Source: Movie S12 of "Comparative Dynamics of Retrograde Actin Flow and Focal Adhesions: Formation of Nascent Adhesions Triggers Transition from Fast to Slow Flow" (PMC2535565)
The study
The authors film cultured cells, mainly rat and mouse fibroblasts spreading on a surface, and compare the movement of the actin network near the cell edge with the behaviour of focal adhesions, the protein complexes that link actin to the substrate.

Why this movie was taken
It follows a stress fibre (actin bundle) and its associated focal adhesion together, in a living REF-52 rat fibroblast with no drug treatment stated. GFP-actin is cyan and marks actin; YFP-paxillin is red and marks focal adhesions. It is a single merged two-colour fluorescence view, about 16 µm × 4 µm. Each channel was imaged every 20 s, for 8 min in total. No clock or scale bar is visible in the supplied frames, and the direction of the cell edge is not stated.

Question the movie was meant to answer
How do actin features along the fibres and the paxillin-marked adhesion each behave over time, relative to one another?

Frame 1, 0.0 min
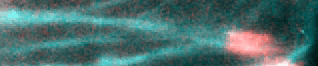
This fibroblast is anchored by a mature focal adhesion, with contractile actin bundles converging on it. In such adhesions, integrins grip the matrix outside the cell, while talin and vinculin link them to actin; paxillin is a scaffold in the same plaque. Myosin II typically tensions the stress fibres, and that pull helps maintain the adhesion. In other cells, new actin can be added to a fibre at its adhesion end, so the fibre's material can travel inward while its anchor stays put. The movie probes this coupling: if actin features and the paxillin plaque move together, the link is rigid; if actin moves past a stationary plaque, the link must slip or the fibre must be growing there.

At the start, paxillin is concentrated in a compact plaque roughly 2.5 µm long, large enough to suggest an established adhesion. At least two GFP-actin bundles merge toward its blunt end, while its opposite end fades toward a dark region that is probably outside the cell, beyond a thin actin-containing margin. A second adhesion, rich in both markers, lies nearer that margin. Actin is unevenly distributed along the bundles, with dense patches well away from the plaque that can serve as natural markers of fibre movement. One frame cannot show motion or tension.

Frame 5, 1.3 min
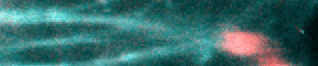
The upper actin bundle is moving inward, away from the cell margin, and the adhesion is sliding the same way but less far. Actin texture on the upper bundle shifts roughly 0.7 µm, while the lower bundle shifts only about 0.3 µm. The paxillin plaque's centre moves about 0.4 µm, with its outer end retreating more than its inner end, so it becomes shorter. Only the upper bundle therefore outruns the plaque; the lower bundle moves no farther than its anchor. Stage drift would shift everything equally, so the upper bundle's extra travel hints at slip at the anchor or fibre growth there, though such diffuse patches need tracking for longer.

At 1.0-1.3 min a short actin hook appears just inward of the plaque and sticks out sideways past the lower bundle. It is probably a small ruffle or actin cluster, not part of the fibre.

Meanwhile the margin appears to retract by about half a micrometre. Its bright actin bundle is gone by 0.6 min and does not return, and the outer adhesion loses much of its actin signal and some of its paxillin. Myosin-driven tension is probably pulling the plaque inward as paxillin turns over faster at its outer end, but neither force nor exchange is measured here.

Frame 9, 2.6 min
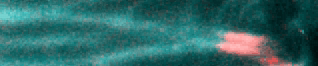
The adhesion has nearly stopped sliding. Its outer end holds position, while its inner end reaches about 0.15 µm farther along the fibres. That inner end is shallowly notched, with its two corners pointing along the converging actin bundles. The notch is already visible at 1.0 min and does not deepen, so it gives no good evidence that paxillin is being reorganised now.

Actin on the upper and lower bundles creeps inward only about 0.2-0.3 µm, slower than before. A third, thinner bundle between them is more informative: its visible outer end draws inward about 0.4 µm while the plaque's centre moves about 0.1 µm. This supports actin moving past the anchor, but only weakly, because this bundle is not seen to reach the plaque. The lower bundle also swings sideways toward its neighbours, as expected if a slanting fibre slides inward or straightens.

Actin goes out of focus at 1.6 min, so the overall dimming is not good evidence of fibre disassembly. A crosswise actin hook on the upper bundle at 1.9-2.2 min is gone by 2.6 min, so it is a transient.

Near the margin, faint actin reappears from 1.9 min and the edge seems to advance slightly, so the earlier retraction was at least partly temporary. That probably reflects renewed local actin assembly, while the main adhesion stays anchored behind it.

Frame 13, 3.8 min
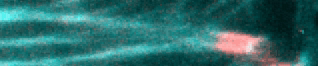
The stress fibres are still intact and keep moving inward past a slowly creeping adhesion. Three bundles sharpen together at 2.9 min, supporting the view that the earlier dimming was focus loss rather than disassembly. The middle bundle's outer end draws inward about 0.8 µm since 2.6 min, and actin texture on the upper bundle moves about as far. The lower bundle moves about 0.4 µm. Over the same time the paxillin plaque creeps inward only about 0.2 µm. That favours actin slipping through the anchor or being added there, with the upper and lower bundles, which run to the plaque, giving the more direct evidence.

The lower bundle has now swung roughly half a micrometre sideways since the start, most of it by 3.2 min, so the bundles lie closer together. Inward sliding of a slanting fibre or straightening under tension would both do this; tension is not measured. Crosswise actin streaks and spots on the fibres at 2.9 and 3.5 min each last one frame, so they are poor markers of fibre movement.

Toward the margin, actin flares beside the outer adhesion at 2.9 min and is gone by 3.2 min, probably a brief burst of assembly. The outer adhesion then loses paxillin signal, suggesting partial disassembly. An actin-rich spot appears at the plaque's outer end at 3.8 min, but one frame cannot establish new assembly.

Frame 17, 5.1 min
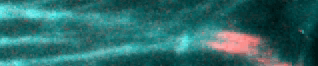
The adhesion holds its grip and splits into two prongs at its inner end, while actin in the stress fibres keeps flowing inward. The dense actin on the upper bundle moves roughly 0.7-1 µm from 3.8 to 4.8 min, with some uncertainty because actin blurs at 4.2 min, then begins to split by 5.1 min. The middle bundle's end and the lower bundle advance about half a micrometre. The paxillin plaque's outer end barely moves, while its inner end extends about 0.25 µm along the fibres, so it lengthens slightly rather than being dragged as a rigid body. From 4.2 min the notch between its two inner prongs deepens, which suggests paxillin accumulating along separate fibre roots; the plaque was near the display ceiling earlier, so part of the split may only now be visible. This is the best support yet for slip at the anchor or actin addition near it.

At 4.8 min diffuse actin just inward of the plaque sharpens into a compact patch, which shifts only 0.1-0.2 µm inward as it brightens by 5.1 min. It lies crosswise and at 4.8 min reaches past the edge of the bundle, so it may be a ruffle or actin cluster crossing the fibres. It offers a sharper marker to follow, but perhaps not of the fibre itself. The actin spot at the plaque's outer end was gone by 4.2 min, so it was transient.

The cell margin draws back at 4.5 min, and actin flares briefly at the outer adhesion at 4.8 min. Paxillin there persists, though dimmer than at the start.

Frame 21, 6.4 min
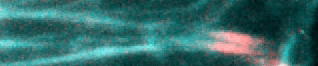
Actin is now clearly flowing inward past an almost stationary anchor, faster than before. The middle bundle's end draws in about a micrometre, actin on the upper bundle moves about 0.9 µm, and a denser stretch on the lower bundle moves roughly a micrometre the same way. Meanwhile the paxillin plaque's inner end stays put and its outer end draws in only about 0.2 µm. If the fibres were rigidly tied to the plaque, the bundles that reach it would not have moved so much farther, so filaments are probably slipping past it or the fibre is lengthening near it. The lower bundle stays continuous between plaque and dense stretch, which suits actin addition at the adhesion end, though stretching is also possible.

The compact patch ends about 1.7 µm farther inward, but about 1.1 µm of that falls in the single step from 5.4 to 5.8 min, when it also changes shape and settles onto the lower bundle. At 6.4 min it again has arms reaching sideways across the gap between the bundles. It may be a crossing structure, or a replacement for the earlier patch, so the bundles are the safer guide and a jerky, stick-slip motion is only a guess.

Near the margin, a curved actin band emerges beside the outer adhesion at 6.4 min, after a faint streak at 6.1 min. It is probably a ruffle or newly forming arc.

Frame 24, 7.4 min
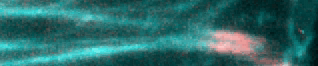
Flow along the stress fibres has slowed, while the adhesion keeps its position. The dense stretch on the lower bundle moves inward only about 0.3-0.4 µm in a minute, and the middle bundle's end about 0.2 µm, both well below the previous interval. The compact patch has merged into the bundle and can no longer serve as a separate marker. Dense actin on the upper bundle shows no consistent displacement. The paxillin plaque's ends fluctuate by about 0.2 µm without net sliding, so this interval adds only weakly to the case for slip. Its two prongs remain separate. Actin still fills the bundle between the plaque and the dense stretch, which fits addition near the anchor, though sliding filaments could also supply it. Uneven flow could reflect changing myosin tension, which is unmeasured.

At the margin, the curved actin band is fainter and blurred at 6.7 min but already lies about 0.6 µm farther outward. It brightens there at 7.0 min and forms a branched structure by 7.4 min. This looks more like ruffling or renewed edge assembly than the inward-moving arc I suggested. The outer adhesion retains paxillin but has dimmed further.

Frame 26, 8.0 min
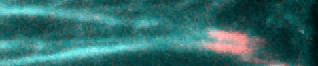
The adhesion ends the movie still anchored, with its stress fibres intact, but over this last interval fibre and anchor creep inward together. Actin on the lower bundle moves inward about 0.2-0.3 µm, and both ends of the paxillin plaque shift about 0.2-0.3 µm. This fits tighter coupling or slower flow, but is too small to choose between them. The case for slip or actin addition therefore rests mainly on 2.6-6.4 min, when all three bundles outran the plaque. A clutch whose engagement varies could explain the changing speed, but so could changing pull.

The split between the plaque's two prongs, present since about 4.5 min, now extends into its middle, so the plaque is becoming two parallel streaks along the fibres. Actin brightens between them at 7.7 min only, and a patch on the upper bundle appears only at 8.0 min, so neither establishes assembly.

At the margin, the edge draws back about 0.4 µm at 7.7 min and partly recovers. The branched actin structure is gone by then and a curved band lies closer to the plaque, before fading. A ruffle folding back could explain this. The outer adhesion keeps only about half the paxillin signal it had at 1.3 min, while the main plaque dims much less; the field edge and bleaching make this only suggestive of disassembly.

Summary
A stress fibre is a contractile bundle whose pull reaches the matrix through an adhesion plaque; its actin can move inward while the anchor holds, if links slip or filaments are added near the anchor. At the start, bundles converge on an established paxillin plaque. By 1.3 min the upper bundle and the plaque have both moved inward, the plaque less, as the margin retracts. From 1.3 to 2.6 min plaque sliding nearly stops and most of the actin slows. Actin dims around 1.6 min from focus loss, and the bundles sharpen again at 2.9 min. Between 2.6 and 6.4 min three bundles move inward while the plaque barely moves, fastest after 5.1 min. The lower bundle swings about half a micrometre sideways by 3.2 min, and from about 4.5 min the plaque's inner end splits into two prongs. After 6.4 min the flow slows, and by 8.0 min fibre and plaque creep together. The plaque ends roughly 1.1 µm inward of its start with its size little changed after 1.3 min, so it is slow rather than fixed. The bundles persist throughout, while actin at the margin flares and fades repeatedly. Tension and assembly were not measured.

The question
Actin features move inward along the fibres, away from the margin, at uneven speed and faster than the adhesion. Averaged over the movie, actin texture moves at about 0.5 µm/min on the upper bundle, 0.6 on the middle and 0.4 on the lower, against about 0.14 µm/min for the plaque. The middle bundle's outer end is the clearest steady marker, drawing in about 2.7 µm between 1.3 and 6.4 min, while the plaque's centre moves about 0.5 µm; this bundle is not seen to reach the plaque. The compact patch at 5.1-6.4 min moves faster, about 1.2 µm/min, but most of that is one step and it may not belong to the fibre. So the relative-motion question is answered: actin outruns a persistent plaque that creeps the same way. The movie does not distinguish slip from actin addition or stretching. In U2OS cells, fibres elongate from adhesions at about 0.25 µm/min when non-contractile but only about 0.02 when contractile [PMC4714978]; the lower bundle outruns the plaque by about 0.25 µm/min, so addition alone is possible there. This is one fibre system in one cell.

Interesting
First, the plaque may creep by remodelling. Its outer end retreats most by 1.3 min and its inner end extends later (by 2.6 and 5.1 min), suggesting paxillin loss outside and gain inside, and its inner end splits along the fibres. In other cells about 40% of paxillin stays bound for over half an hour [PMC6639384], so some may instead be carried along. Moderate confidence; bleaching a stripe across the plaque would show whether the stripe moves with it or the ends exchange.

Second, the compact patch lies crosswise to the fibre, reaches past the bundle at 4.8 min, and at 6.4 min actin seems to span the upper and lower bundles at the same level. Similar crosswise hooks come and go at 1.3 and 2.2 min. They could be ruffles above the fibres, transverse arcs or crosslinked clusters, rather than actin made at the plaque. Low to moderate confidence; imaging α-actinin, myosin II and a formin, with photoactivated actin at the plaque, would separate these.

Third, the outer adhesion loses most of its steady actin signal by 1.3 min, then its paxillin fades to about half by 8.0 min, despite later actin flares. It may be losing its fibre link before its scaffold. Low confidence, since the field edge cuts it off and bleaching is uncontrolled; wider-field TIRF with vinculin and traction measurements would test this.

